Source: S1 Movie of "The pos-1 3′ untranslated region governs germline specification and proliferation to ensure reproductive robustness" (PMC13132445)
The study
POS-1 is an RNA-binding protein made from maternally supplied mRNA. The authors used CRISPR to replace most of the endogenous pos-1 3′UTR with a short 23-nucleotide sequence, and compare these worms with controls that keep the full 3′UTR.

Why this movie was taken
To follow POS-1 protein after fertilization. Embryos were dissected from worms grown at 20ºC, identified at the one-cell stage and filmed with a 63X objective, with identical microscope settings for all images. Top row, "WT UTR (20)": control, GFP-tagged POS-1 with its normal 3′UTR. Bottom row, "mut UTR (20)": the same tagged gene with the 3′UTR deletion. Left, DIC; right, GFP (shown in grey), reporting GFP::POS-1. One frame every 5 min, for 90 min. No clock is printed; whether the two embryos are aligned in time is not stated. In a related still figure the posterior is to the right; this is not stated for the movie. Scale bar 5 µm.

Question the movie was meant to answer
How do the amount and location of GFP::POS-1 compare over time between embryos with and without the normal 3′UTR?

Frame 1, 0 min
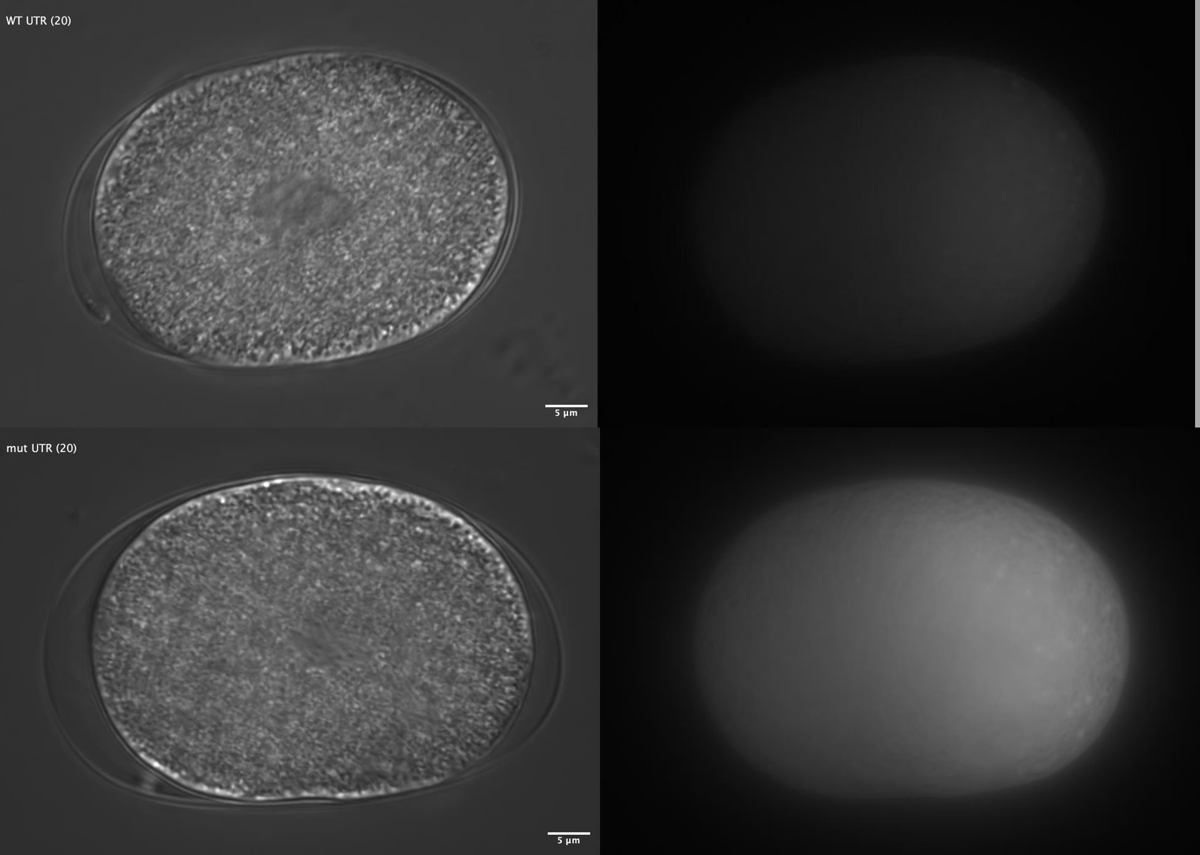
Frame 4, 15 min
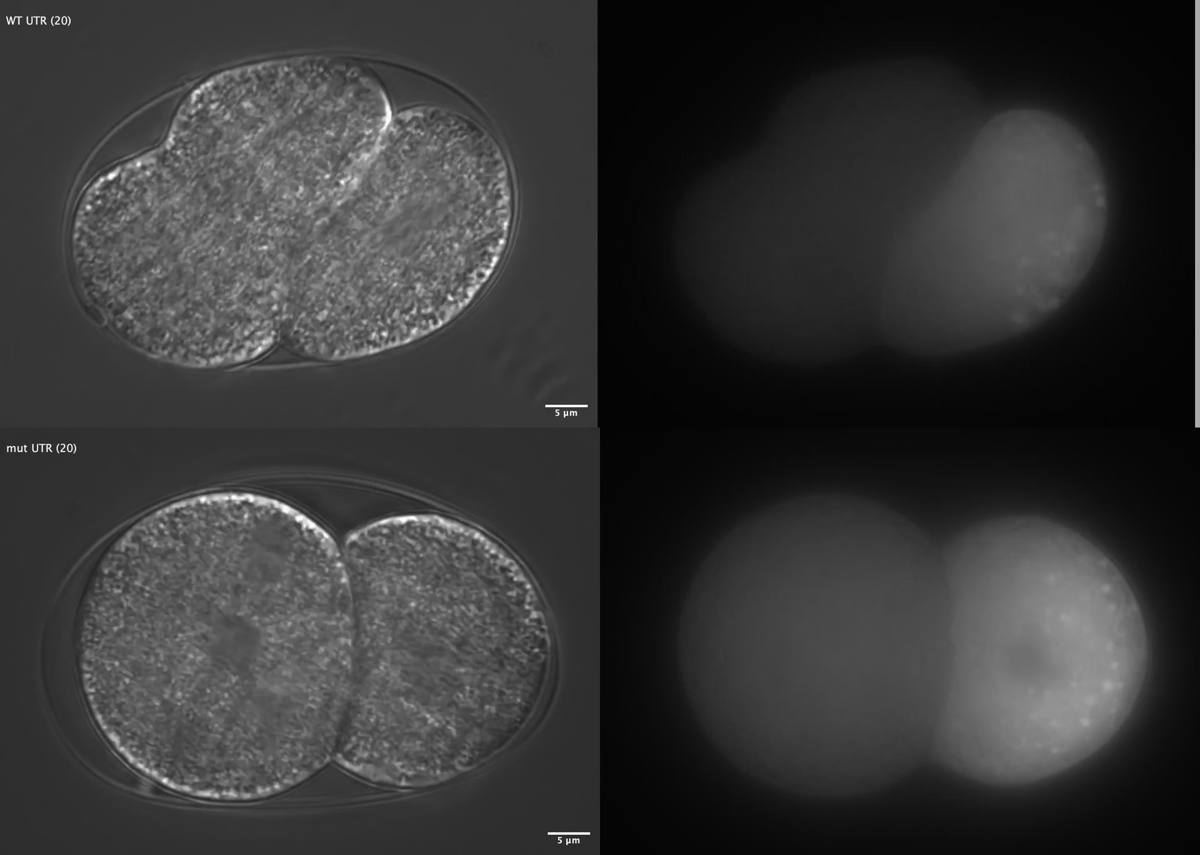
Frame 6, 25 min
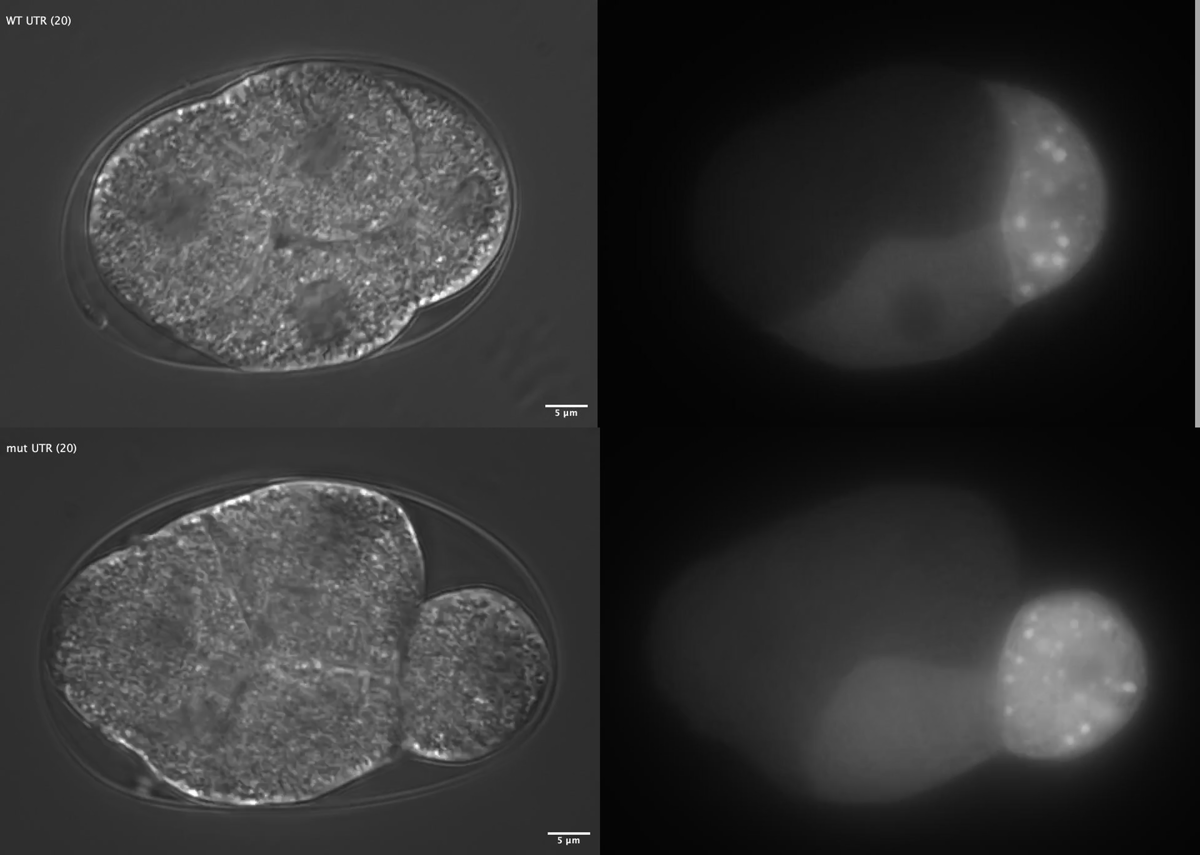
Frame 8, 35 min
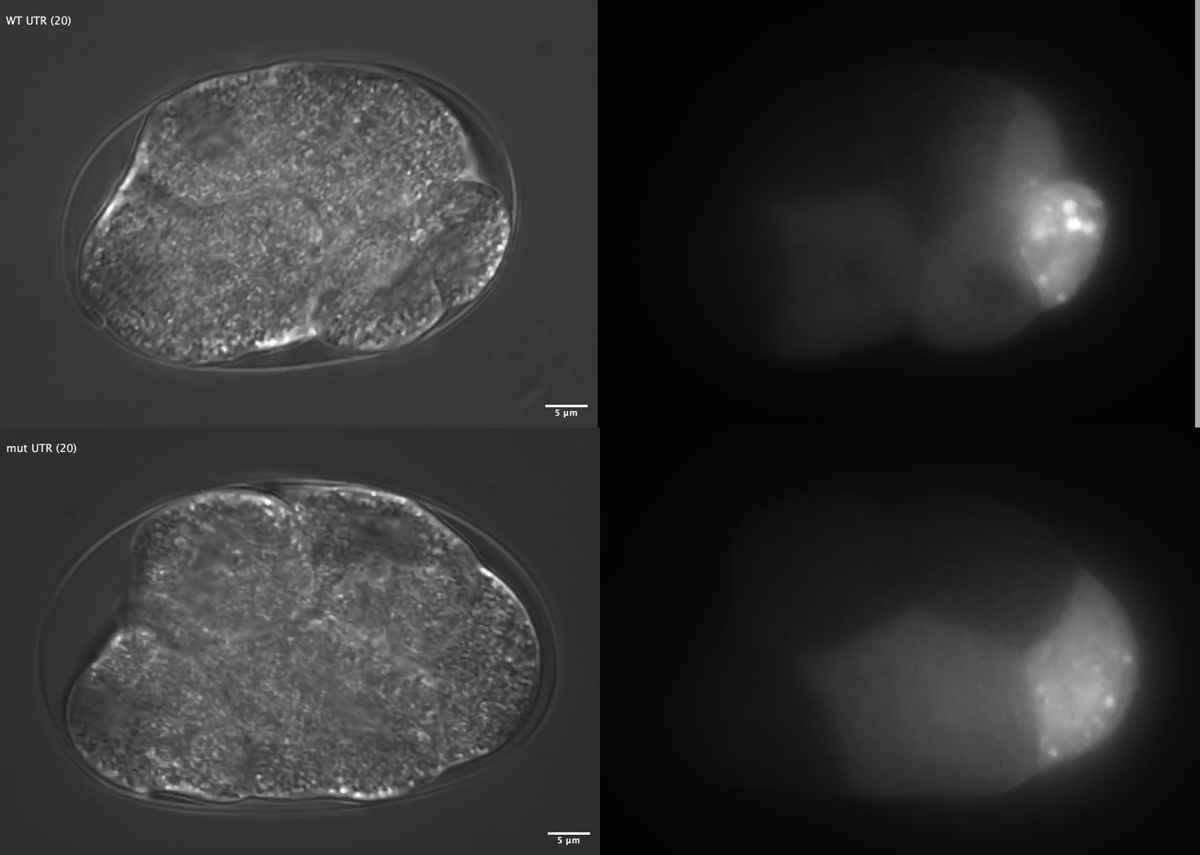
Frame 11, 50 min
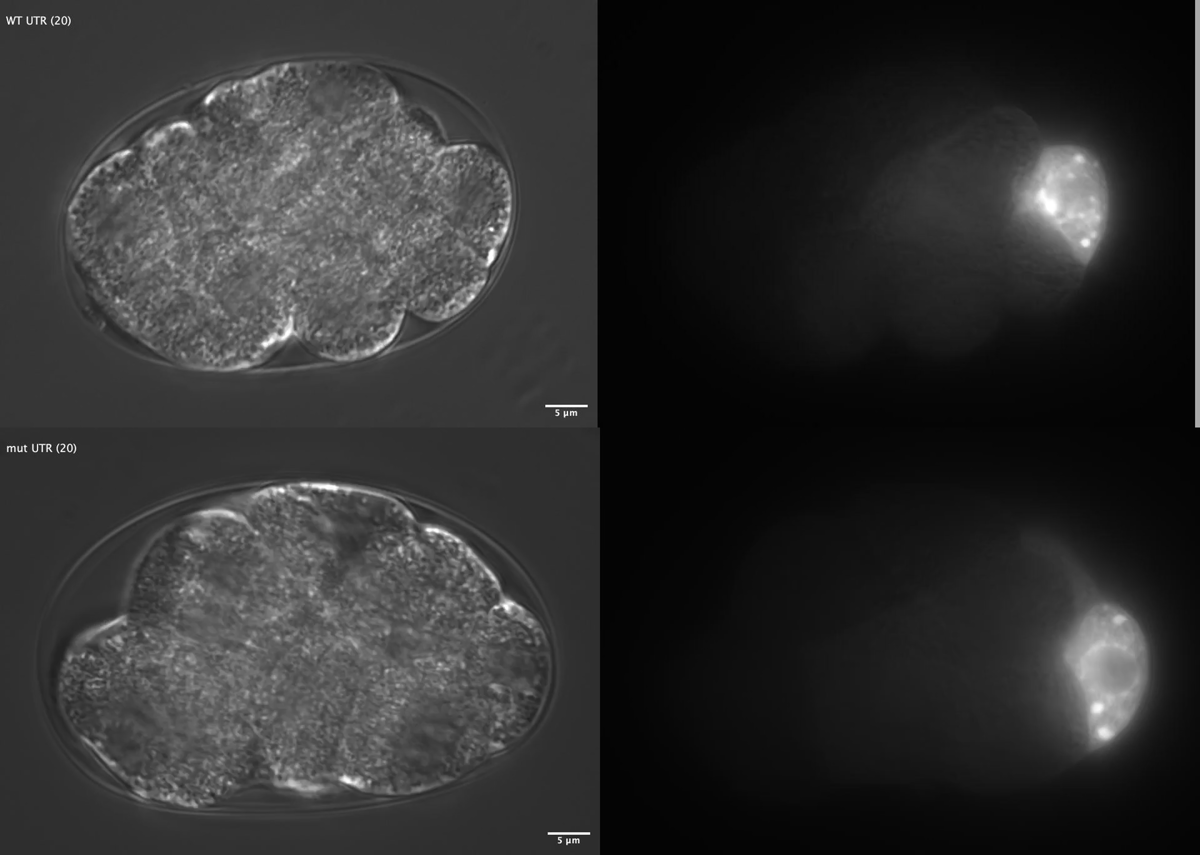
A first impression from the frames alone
The mutant's early POS-1 excess disappears within three germline divisions. Frames: at identical settings the mutant zygote is about three times brighter than the control, P2 differs by only about a third, and P3 is similar or slightly dimmer in the mutant. Knowledge: early embryos run on maternal mRNA, so level depends on translation, mRNA stability and protein turnover. Inference: a UTR that only represses would leave the mutant persistently high, unless turnover buffers the level. Convergence suggests that the deleted UTR also supports later synthesis or mRNA persistence, or that POS-1 level is capped in the germline, for example by feedback. This is one pair of embryos.

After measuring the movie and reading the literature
Mutant embryos lose their early POS-1 excess
In both embryo pairs filmed, worms whose pos-1 gene lacks most of its 3′UTR start with about two to three times the normal POS-1 protein and lose that excess as the germline cells divide, as the source paper already measures.

What could not be tested comes first: no movie measures POS-1 synthesis, turnover or embryonic pos-1 mRNA, and there is one embryo per genotype at each temperature.

The observation holds in 2 of 2 pairs. At 20ºC the mutant germline cell has 2.77 times the control signal at one cell, 1.77 in P1, 1.27 in P2 and 0.90 in P3, close to the first reader's estimates. At 25ºC the series is 1.83, 1.35, 0.72 and about 0.5, with the control saturated.

Both sides move. Whole-embryo GFP rises and then falls in the control, but only falls in the mutant. In the 20ºC germline cell the control rises about fourfold from one cell to P3 and the mutant about 1.3-fold. Delayed GFP maturation could exaggerate the control's rise.

Whether the mutant then falls short differs between pairs. At 20ºC I cannot claim it: integrated P3 signal is equal (1.01-1.05), and an extreme bleaching correction applied to the mutant alone raises the ratio above 1. At 25ºC it survives that correction (0.69-0.96). So convergence is a fair word at 20ºC, and crossover at 25ºC.

The 25ºC pair also speaks against a single fixed ceiling on POS-1, one of the first reader's two ideas, because control cells reach at least twice the mutant level. Feedback through the deleted UTR, which contains a predicted POS-1 site, is not excluded. The other idea, that the UTR supports later synthesis or mRNA persistence, fits better, with lower adult pos-1 mRNA as indirect support (log2 fold change -1.82). That RNA comes from whole adults, some lacking gonad arms.

The source paper already reports this. Fig 4D plots 7-10 movies per group: mutant 2.0-fold at time zero at 20ºC, curves crossing at about 27 min at 20ºC and 10 min at 25ºC, and mutant at 0.49 of control at 85 min at 25ºC, with no significant late difference at 20ºC. The authors conclude that the UTR represses POS-1 in the germline and enhances it after fertilization. The 20ºC movie is more extreme and slower than that cohort: it crosses at about 55 min after cleavage.

Outside the source, mex-3 shows a similar dual role under heat, and PIE-1 a similar rise in the germ lineage. What is left is a per-cell reading of a published whole-embryo result, from two pairs. The finding is real, already in print, and of low further interest.

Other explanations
1. A UTR-independent cap on POS-1 in germ cells, about 5% as main cause. For: P3 is near-equal at 20ºC (0.90-1.05). Against: at 25ºC the control reaches at least twice the mutant, so there is no common level in that pair. Caveat: temperature changes the level, so this excludes one fixed ceiling, not every form of regulation.
2. Feedback of POS-1 on its own mRNA through the UTR: not excluded and not separable from the main explanation, about 10% as a contributor. The deletion removes a predicted POS-1 site; the paper raises autoregulation for repression. Untested.
3. Faster POS-1 protein loss in the mutant with equal synthesis, about 5%. The coding sequence is the same; turnover was not measured.
4. Imaging effects as the main cause, about 5%. GFP made shortly before imaging matures late, which could exaggerate the control's rise; bleaching hits an old pool harder. They could remove the 20ºC shortfall but not the 25ºC crossover.
5. An untypical pair, under 2% for the overall shape: the cohort agrees. The 20ºC pair is, however, more extreme and slower than the cohort (whole-embryo 2.5-fold at first cleavage against 2.0; crossing at about 55 min against about 27 min).

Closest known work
Nearest: PMC13132445 (source, opened): same experiment, excess, decay, crossover and explanation. Left over: only that it measures whole embryos, whereas I measured the germline cell in two pairs.
PMC12710607 (opened, passages): mex-3 UTR loss de-represses in the germline yet lowers MEX-3 in maturing oocytes and early embryos during temperature stress; same kind of dual role, different gene.
PMC8412283 (opened, passages): mex-3 UTR deletion and germline de-repression; no embryo time course in the passages read.
PMC6288838 (opened, passages): PIE-1 rises about 4.5-fold from one to four cells, helped by germline translation; parallels the control rise; no UTR deletion.
PMC9686995 (opened, passages): POS-1 in P4 depends redundantly on MEG proteins; no UTR test.
PMC13286378 (opened, passages): SPN-4-directed clearance of maternal mRNAs; POS-1 appears as a regulator of nos-2.
PMC11266749 (opened): no mention of pos-1 found.

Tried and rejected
Withdrawn from my first draft: a shortfall at 20ºC (integrated P3 ratio 1.01-1.05, and lost under extreme bleaching correction); 'most POS-1 in P3/P4 depends on the UTR' (the mutant reaches about 0.9 of control in P3 at 20ºC); a common crossing time of 15-20 min in Fig 4D (a check shows about 10 and 27).
Rejected: one fixed germ-cell ceiling; repeated or spliced frames; stage mismatch, since stage matching keeps the trend; bleaching as the whole cause.
Limits: early threshold masks spill into AB or EMS, so the disk is preferred; at frames 15-19 (20ºC) the mutant P3 has not visibly divided, so stages do not match.

